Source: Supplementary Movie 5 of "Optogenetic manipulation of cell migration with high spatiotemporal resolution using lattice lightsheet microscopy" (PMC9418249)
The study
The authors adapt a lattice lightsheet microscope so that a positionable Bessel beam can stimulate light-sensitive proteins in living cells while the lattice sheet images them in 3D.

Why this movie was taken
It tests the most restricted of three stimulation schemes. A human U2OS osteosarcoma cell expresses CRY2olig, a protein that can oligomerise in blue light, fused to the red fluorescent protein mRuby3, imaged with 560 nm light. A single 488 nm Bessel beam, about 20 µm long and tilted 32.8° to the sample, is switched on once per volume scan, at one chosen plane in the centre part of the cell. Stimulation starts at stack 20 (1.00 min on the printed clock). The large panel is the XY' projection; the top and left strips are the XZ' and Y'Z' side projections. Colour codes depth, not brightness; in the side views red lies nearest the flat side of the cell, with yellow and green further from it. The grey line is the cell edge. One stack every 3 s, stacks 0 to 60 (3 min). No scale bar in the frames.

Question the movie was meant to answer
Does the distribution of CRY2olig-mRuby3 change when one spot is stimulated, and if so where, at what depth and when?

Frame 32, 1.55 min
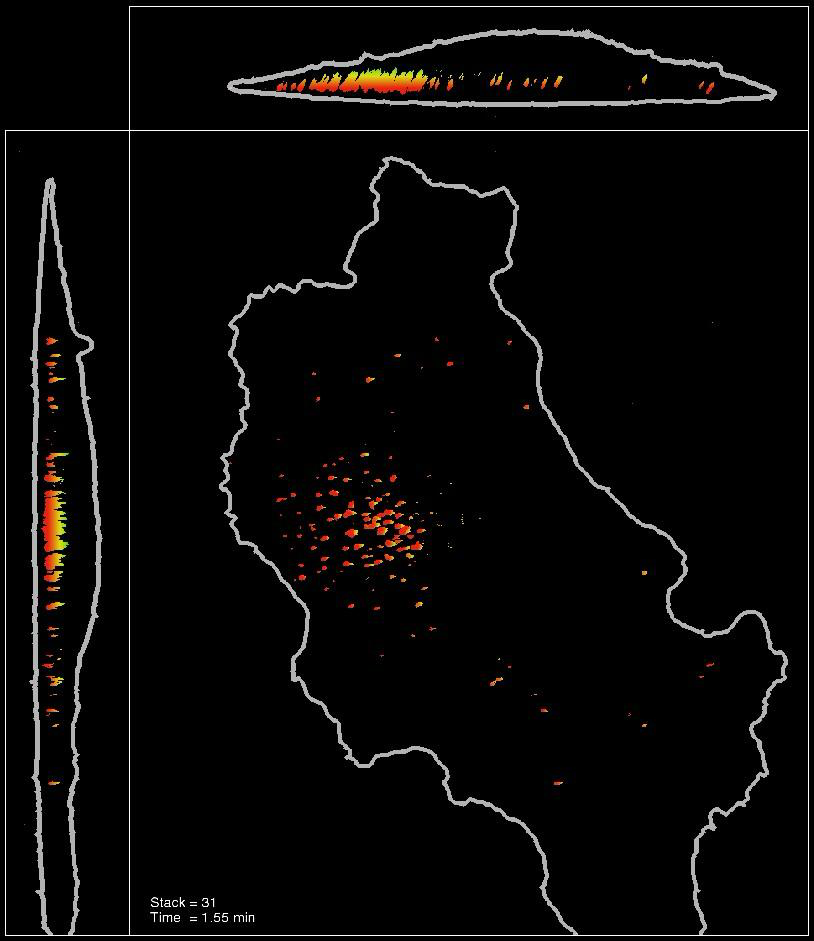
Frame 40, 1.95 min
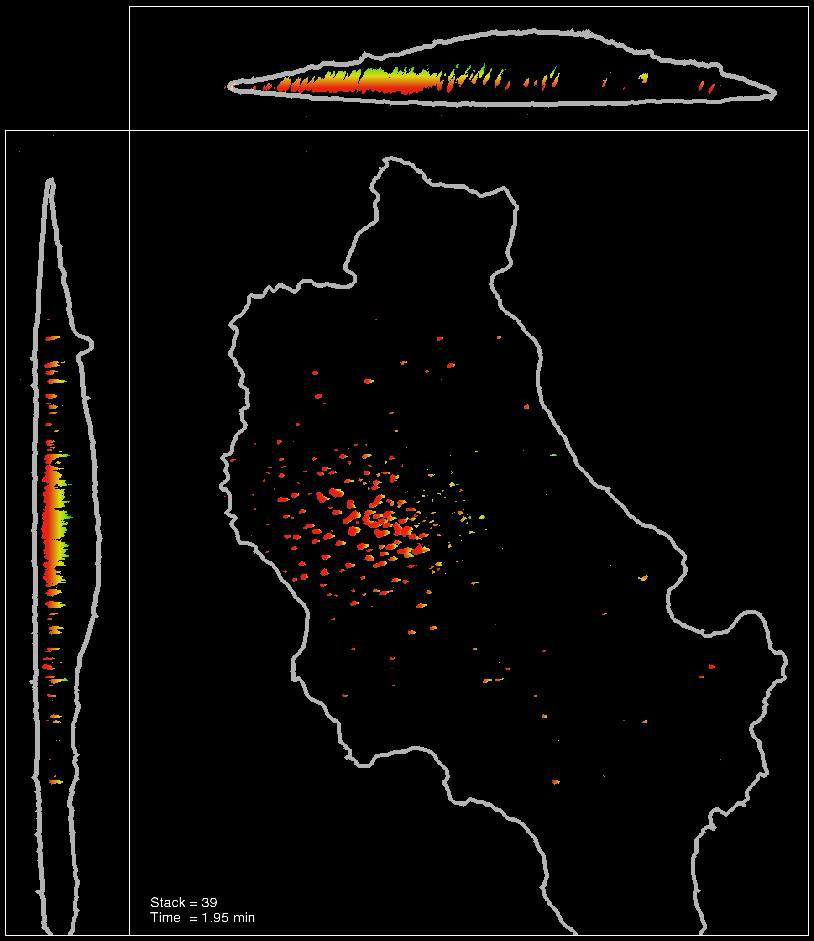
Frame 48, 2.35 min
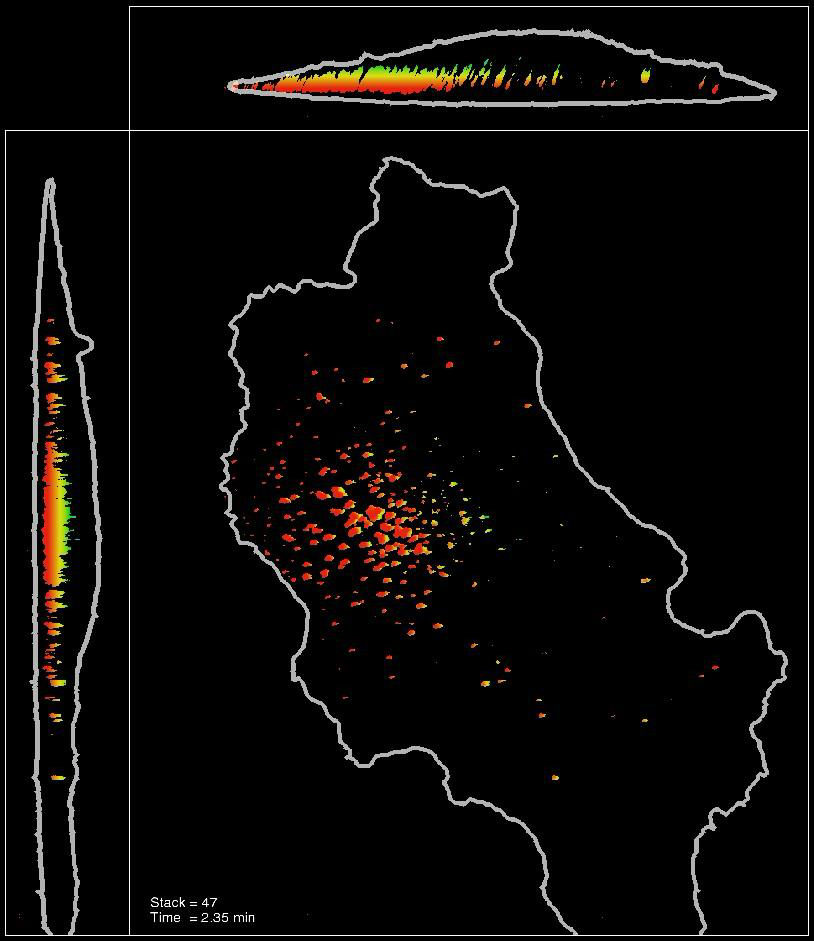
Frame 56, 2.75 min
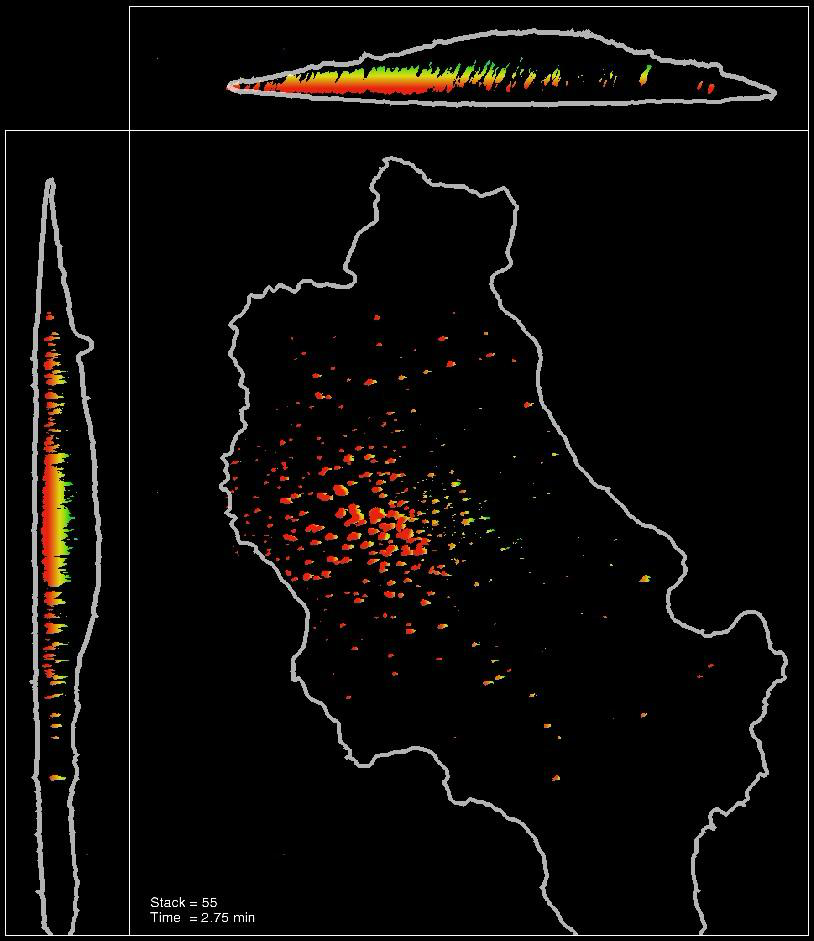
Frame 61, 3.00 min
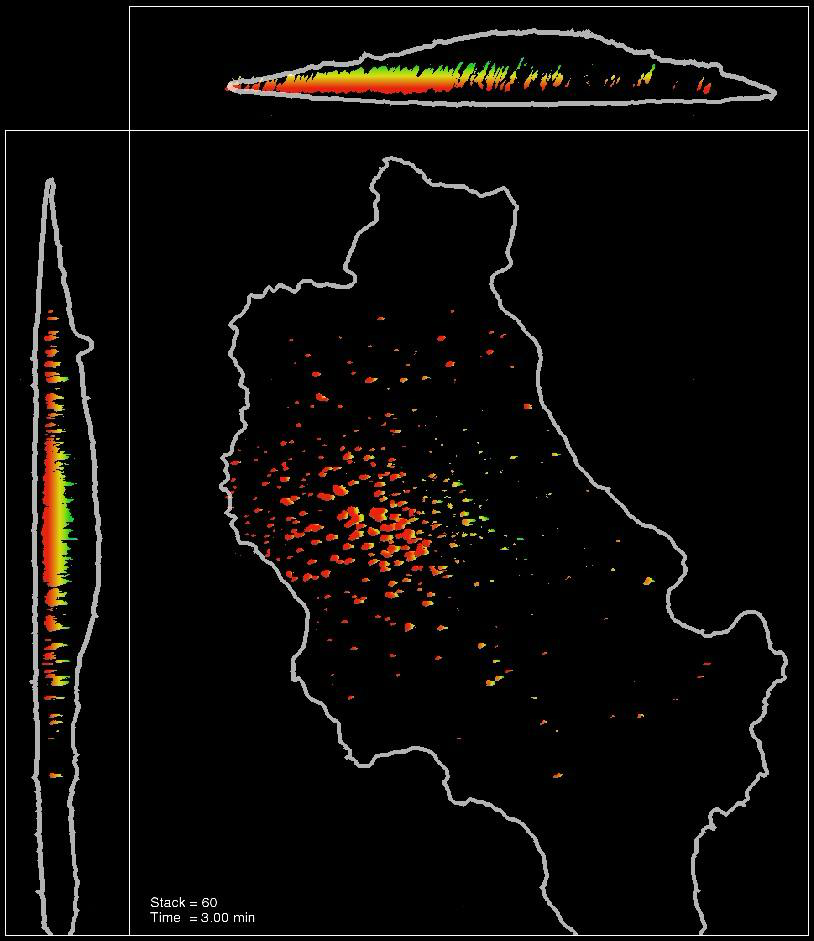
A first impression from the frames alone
Large low clusters give way abruptly to smaller, higher, later clusters toward the probable nucleus. Seen: the cytoplasmic patch fills between about 1.20 and 1.45 min with large low clusters and stops along a fairly sharp border. Only fine mid-height clusters appear beyond it; they multiply from about 1.70 min, stay small, and still gain at 3.00 min while the patch is near plateau. Established in other work (PMC5482817): CRY2olig clusters in both nucleus and cytoplasm. Inference: the nucleus probably begins here. Its interior may restrict cluster growth or coalescence, or activated protein may cross the envelope slowly. Direct activation by a higher part of the tilted beam, or clusters in thin cytoplasm above or below the nucleus, could give the same pattern. The delay is informative because direct illumination alone would be expected to start both sides together, unless threshold or local concentration differs.

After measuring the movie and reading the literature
Light-made protein clusters stay small in the nucleus
Large light-made clusters stop at what is very probably the edge of the cell's nucleus, where clusters stay smaller; their late arrival there is mostly explained by the nucleus lying outside the light beam.

A spot of blue light in one cell makes CRY2olig cluster. The first reader saw large, low clusters stop along a border, with smaller, higher, later ones beyond, and guessed that the nucleus starts there and either restricts growth or delays entry.

The pattern is real in the one cell filmed. Median projected area falls from 28-55 pixels at 1-5 um outside the border to 5-17 within three micrometres inside, and inside clusters keep multiplying late, 1.48-fold against 0.98-fold outside.

The nuclear guess is very probably right. Movie 12 is a raw stack of the same cell. After deskewing and alignment its outline and old clusters match, and a bright oval with nucleolus-like holes has its edge at the border. There is no nuclear dye.

The delay does not need the nucleus. The published cross and Fig. S12b place the beam in cytoplasm, a few micrometres from the nucleus and rising away from it. Pooled cytoplasm at equal distance starts about 30 s earlier, but that is largely the side under the beam. Cytoplasm above and below in the image starts at stacks 29-39, against 38-50 in the nucleus, and half-rise times overlap. A small extra delay remains possible but counts are only two to nine clusters. When nuclei are lit directly, they respond as promptly as cytoplasm, in three of three raw cells of Movie 1.

The size difference is the sturdier part. In those three cells nuclear texture hardly coarsens from stack 22 to 59 (half-width 1.18-1.22, 1.36-1.43, 1.45-1.45 pixels), while cytoplasm ends wider, at 1.36-2.11. Single raw slices in Fig. S6c show the same contrast. Several measurements weaken it: in Movie 5 the difference is small at matched height (17 against 22 pixels) and gone at 10-13 um; Movie 1 is a saturated projection; and the 0.5 nW cell shows the reverse order early. Why nuclear clusters stay small is untested. Chromatin is a candidate, since it limits light-made condensates in U2OS nuclei, as is lower activated concentration in Movie 5.

The source reports delay with distance and calls it diffusion; it shows, but does not mention, the fine nuclear clusters. CRY2olig cluster sizes in both compartments were already compared under whole-cell light. What remains new is modest: this border is the nuclear edge, and lit nuclei cluster promptly but do not coarsen in these cells. A nuclear marker and unthresholded 3D volumes would settle size; off-axis matched distances would settle entry.

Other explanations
1. Plain diffusion from a tilted beam, no barrier: now favoured for the lag, 0.8. For: the side beneath the rising beam starts at stacks 25-29, off-axis cytoplasm 29-39, nucleus 38-50; the source plots 40 s for a cluster 5 um away.

2. Envelope slows entry: 0.2. For: nuclear onset is still a few stacks later than off-axis cytoplasm in most bins. Against: half-rises overlap, counts are small.

3. Higher part of the beam lights the nucleus directly: 0.05. Against: beam maps to x 264 at 2.8 um and further left higher up; lit nuclei respond at once. Side lobes or scatter not excluded.

4. Clusters are in thin cytoplasm above or below the nucleus: 0.12. Against: approximate depth is nuclear mid-height; some orange ones at the edge may be cytoplasmic.

5. Size difference is display threshold, projection or height: 0.25. For: weak at matched hue and absent at 10-13 um. Against: raw Movie 1 and unprojected S6c slices.

6. Nucleus inherently slow: 0.03. Against: 3 of 3 Movie 1 cells; the probable nucleus at 0.5 nW reaches half-rise at stack 27 vs 31-34.

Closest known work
PMC5482817 (opened) is the nearest: in HeLa cells CRY2olig clusters in nucleus and cytoplasm after whole-cell light, with size distributions plotted for both and accumulation at nuclear speckles. Same: CRY2olig, both compartments, size. Different here: U2OS, local beam, 3D raw time course showing nuclear texture hardly coarsens while cytoplasm does. I read passages, not its plotted values.

PMC12254321 (opened): in U2OS nuclei, chromatin state limits growth and coarsening of light-made condensates. Same: a possible cause. Different: other protein system, nucleus only.

PMC8613291 (title and abstract only): chromatin slows nucleolar coalescence, simulation.

PMC9418249 (source, opened): delay with distance, read as diffusion.

Left as new: only that the border in this cell is the nuclear edge, and the lack of nuclear coarsening in these movies.

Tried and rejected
My first reading, a roughly 30 s nuclear lag at matched distance, compared the nucleus with cytoplasm partly beneath the beam; splitting by direction removed most of it. Direct nuclear lighting: rejected by beam position. Inherently slow nucleus: rejected by lit cells. The bright 488 nm signal in plane 86 was mainly a drawn ellipse, used only as a position mark and confirmed by Fig. S12b. Movie 11 reconstruction failed. Depth-matched size in Movie 5 is too sparse to decide.

